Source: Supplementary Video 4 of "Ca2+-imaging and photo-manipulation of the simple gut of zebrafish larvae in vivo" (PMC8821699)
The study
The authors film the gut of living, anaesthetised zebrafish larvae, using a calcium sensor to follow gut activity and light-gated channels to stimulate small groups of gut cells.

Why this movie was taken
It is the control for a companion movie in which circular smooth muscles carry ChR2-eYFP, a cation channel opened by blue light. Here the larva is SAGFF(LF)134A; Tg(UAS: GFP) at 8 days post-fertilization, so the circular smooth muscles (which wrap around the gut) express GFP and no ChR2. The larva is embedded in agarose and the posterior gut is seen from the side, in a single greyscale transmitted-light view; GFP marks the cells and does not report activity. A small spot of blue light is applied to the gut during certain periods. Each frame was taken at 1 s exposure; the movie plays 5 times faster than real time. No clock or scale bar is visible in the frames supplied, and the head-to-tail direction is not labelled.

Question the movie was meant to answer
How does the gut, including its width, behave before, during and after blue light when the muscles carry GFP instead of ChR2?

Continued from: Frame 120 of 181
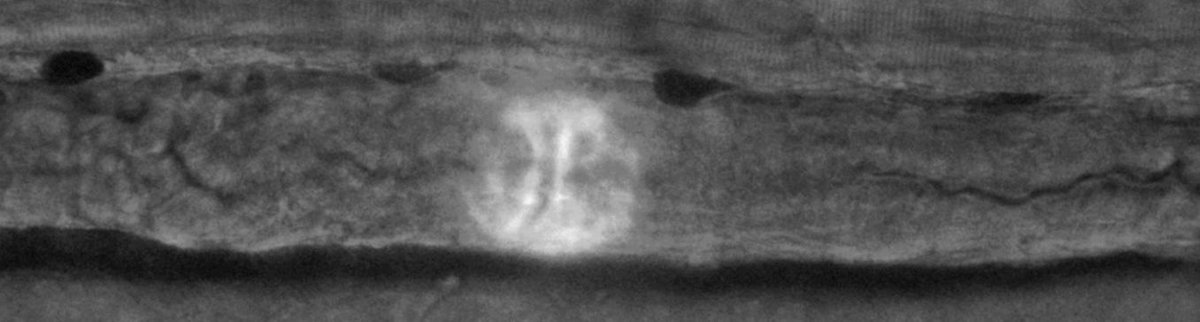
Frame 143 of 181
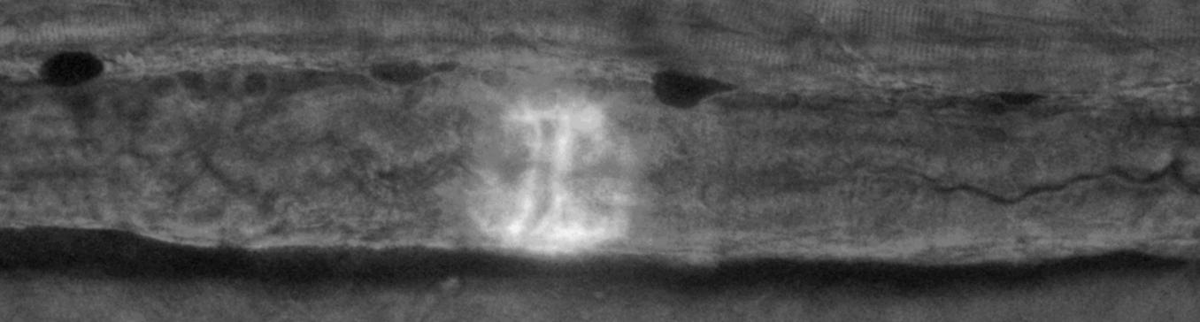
The lit circular muscle is carried through the end of one wave, rests, then meets the start of a sixth, without a constriction ring. Until about frame 122 the GFP-positive fibres continue toward the folded end, then creep back by 130. Around frames 123–124 the dorsal fibres dip inward by about 3% of the gut's width, while the ventral wall lies slightly outward, and recover within a few frames. A smaller dip came under the first light around frames 40–42 and in darkness near 65 and 95, so this is probably wave passage or tilting, although a minor effect of light on its size cannot be excluded.

By about frame 128 the mucosal folds have regained rounded outlines and the arched lumen line leading to the spot has reappeared, while the ventral shoulder flattens. Little moves through frame 138.

The folds then start sliding toward the lit segment, fastest at 141–142, and lose their outlines. The previous push began near 113, so the rhythm continues with no obvious shift, and no immediate light trigger is apparent. At 143 the fibre bands blur and appear to shift slightly toward the folded end, against the push, probably as this stretch tilts.

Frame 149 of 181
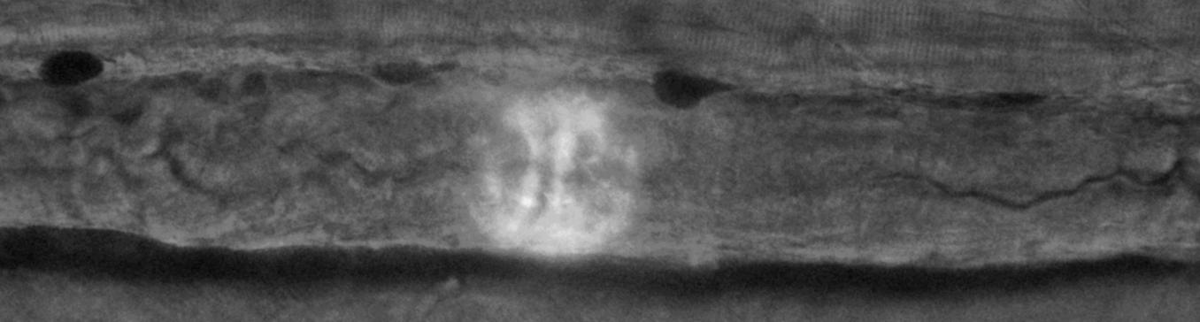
The sixth wave turns from push to pull and passes through the lit segment. At the folded end the oblique cleft retreats and deepens from about frame 146, rounded folds regain their outlines, and the lumen line leading to the spot reappears by 147. The GFP-positive fibres first recover their place by 145–146, then are drawn toward the folded end through 149, by about 2–3% of the gut's width, as in frames 37–39. They blur and a curved band beside them shows better, but the main bands keep nearly the same spacing. A reversal soon after a push also occurred in the dark around frames 116–119, so light seems unnecessary for it, with wall recoil or longitudinal pull the likely drivers.

Beyond the spot, a dark lumen stretch appears around frames 145–146 and fades by 149, probably epithelium briefly compressed or tilted as the wave passes, as at frame 66. The far segment is displaced last, at 148–149.

After about 30 frames of light, as long as the first exposure, the ventral wall under the spot lies about 2% farther out, the opposite of a squeeze, and no ring forms. The ventral shoulder stays fairly steep, so tension there has probably not fully fallen.

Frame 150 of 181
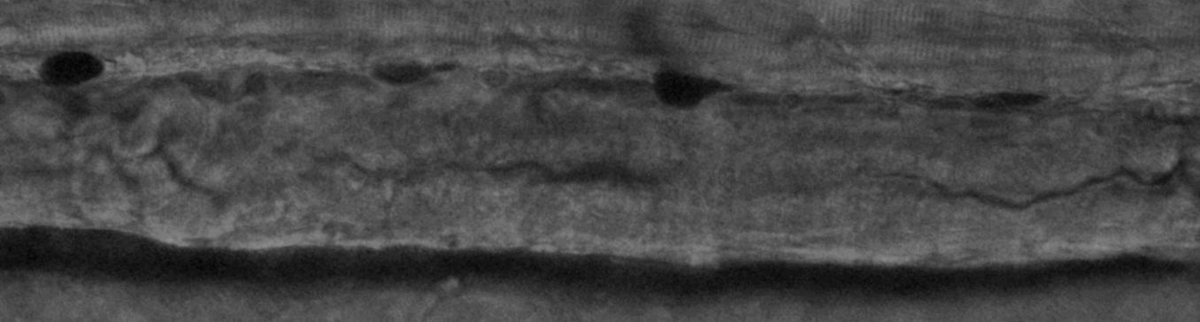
The second blue-light exposure has ended after about 30 frames, and the circular muscle shows no release, again as expected if it had never contracted. The GFP-positive bands vanish at once because their excitation has stopped. The ventral wall and dorsal border beside them hold their positions, so gut width is unchanged across the switch.

With the glow gone, the formerly lit epithelium shows a dark, thickened lumen stretch, thinning toward the folded end. It was masked until now, so it need not have formed at light-off. A similar stretch was present at frames 117–119, in the dark and at the same pull phase of the gut's cycle, so light is not needed to produce it. Sliding or tilted epithelium remains likelier than an opened lumen, though a slight parting of its faces is possible.

The oblique cleft and ventral shoulder at the folded end barely change, and the far lumen is still. One dark frame cannot exclude a slower response to light-off.

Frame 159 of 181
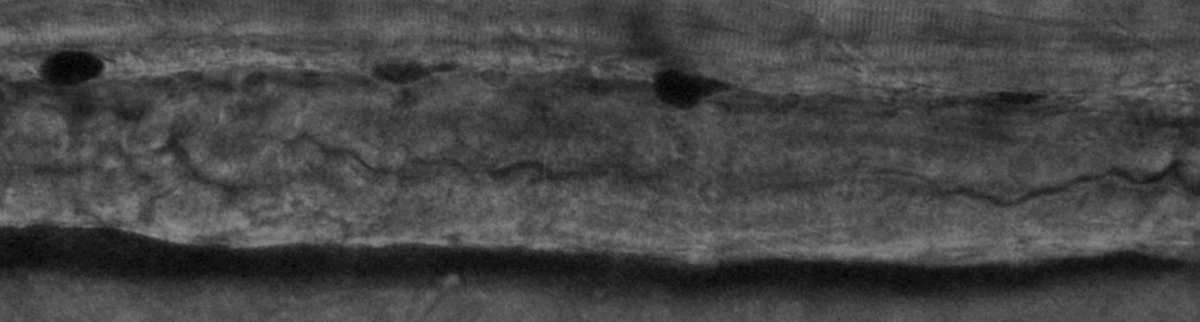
The folded end of the gut relaxes as its sixth push-and-pull cycle ends. Most of the release comes by about frames 153–155: the ventral shoulder flattens into a gentler slope, the oblique cleft eases slightly toward the formerly lit segment, and a second cleft appears between folds on its ventral side. Little moves afterward, as expected if muscle tension falls quickly and the stretched wall recoils.

The relaxation follows light-off, but the gut relaxed similarly in darkness (frames 95–103) and under continuous light (120–128), so the switch is probably coincidental.

In the mid-gut, the dark, thickened lumen stretch gives way by frame 153 to a thin, arched line joining the one from the folded end. This quick reversal with the wall's release favours epithelium sliding or tilting, though brief parting of its faces remains possible. The far lumen changes little. The formerly lit segment keeps its width, with no delayed ring or rebound widening nine frames after light-off.

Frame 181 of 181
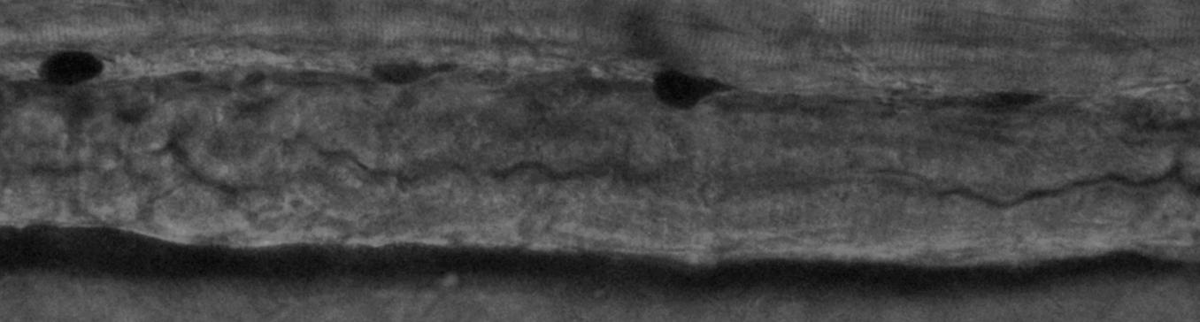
The gut runs a seventh travelling push-and-pull cycle in the dark and returns close to where it began. The mucosal folds are quiet through frame 163, slide toward the formerly lit segment at 165–167 and start back by 169, losing their rounded outlines around a steep oblique cleft. The push is greatest in the mid-gut at about 169, beyond the formerly lit segment at 170–172 and at the far end near 176. By 177–181 the folds and arched lumen line reappear as the ventral wall eases. The mid-gut lumen again darkens and thickens, around 170–174, then thins, so sliding or tilting epithelium remains the likelier reading.

This push starts about 25 frames after the sixth. Seven similarly spaced waves, all running the same way in light and dark, make an intrinsic rhythm, perhaps enteric or pacemaker-driven, much more likely than a light response.

The formerly lit segment bulges outward by only about 1% as the wave passes, with no delayed ring. In this larva, two blue-light exposures of GFP-bearing circular muscle produced no visible light-locked constriction. This supports attributing any such narrowing in the companion movie to ChR2, though subtle light effects on timing cannot be excluded.

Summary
The larval gut is a muscular tube: circular muscle narrows it, longitudinal muscle shortens it, and the mucosa is carried along. Here weak spontaneous waves ran along it. In each, mucosal folds at the folded end slid toward the mid-gut by up to about a tenth of the gut's width, then were drawn back. The same push-and-pull reached the mid-gut up to three frames later and the far end after about eight or nine, always travelling away from the folded end.

Pushes began near frames 5, 31, 60, 88, 113, 140 and 165, every 25–29 frames, or roughly 25–29 s if the 1 s exposures ran back to back. Enteric neurons or pacemaker cells plausibly pace them, but neither was seen. Anaesthetised larvae in other work also show propagating contractions (PMC11611181).

Blue light was on at frames 32–61 and 120–149, revealing GFP-positive circular fibres in one mid-gut segment. The waves carried these fibres away from the folded end and back (most clearly at 33–39) without forming a ring. By frame 181 the mucosa had nearly regained its starting arrangement.

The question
The movie answers clearly for gut width in this larva: no light-locked constriction is visible. The lit segment's width stays within about 2–3% of its resting value. Its ventral wall bulges outward slightly as each wave passes, in light and dark. The dorsal fibres dip inward by about 3% at frames 123–124, less at 40–42 and in dark waves. In the companion ChR2 movie, the lit segment narrows by roughly a fifth within a few frames and stays narrow while lit.

It answers only partly for overall behaviour. The first light-on fell one frame after a push began and the first light-off two frames after another, and each exposure lasted about one cycle, so subtle effects on timing cannot be excluded. Pushes in darkness at 5, 88, 113 and 165 show that light is unnecessary. The result supports attributing narrowing in the companion movie to ChR2, but one larva and one segment cannot establish it alone.

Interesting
1. The waves keep a steady interval and direction through light and dark. I am confident of both, unsure of their source. The folded end is probably nearer the mouth, since the posterior intestine has the shortest folds (PMC11611181), which would make the waves run toward the anus; the movie does not label this. Longer dark recordings with muscle calcium imaging, with and without tetrodotoxin to silence neurons, would help separate neural from myogenic pacing.

2. The mucosa slides lengthwise with little narrowing, and the motion weakens toward the far segment. Longitudinal muscle may dominate, perhaps mixing contents, or a stronger contraction outside the view may push and pull this region. Circular muscle could still contribute, since the paper's calcium movie shows it becoming active region by region during peristaltic movements. A wider field and separate calcium sensors in the two muscle layers would test this.

3. A mid-gut stretch of lumen darkens and thickens during the pull (117–119, 170–174; also seen at 150). It could be epithelium tilting through focus, or its faces parting slightly. I favour tilting, with low confidence. Fast volumetric imaging with fluorescent dye in the lumen would decide.

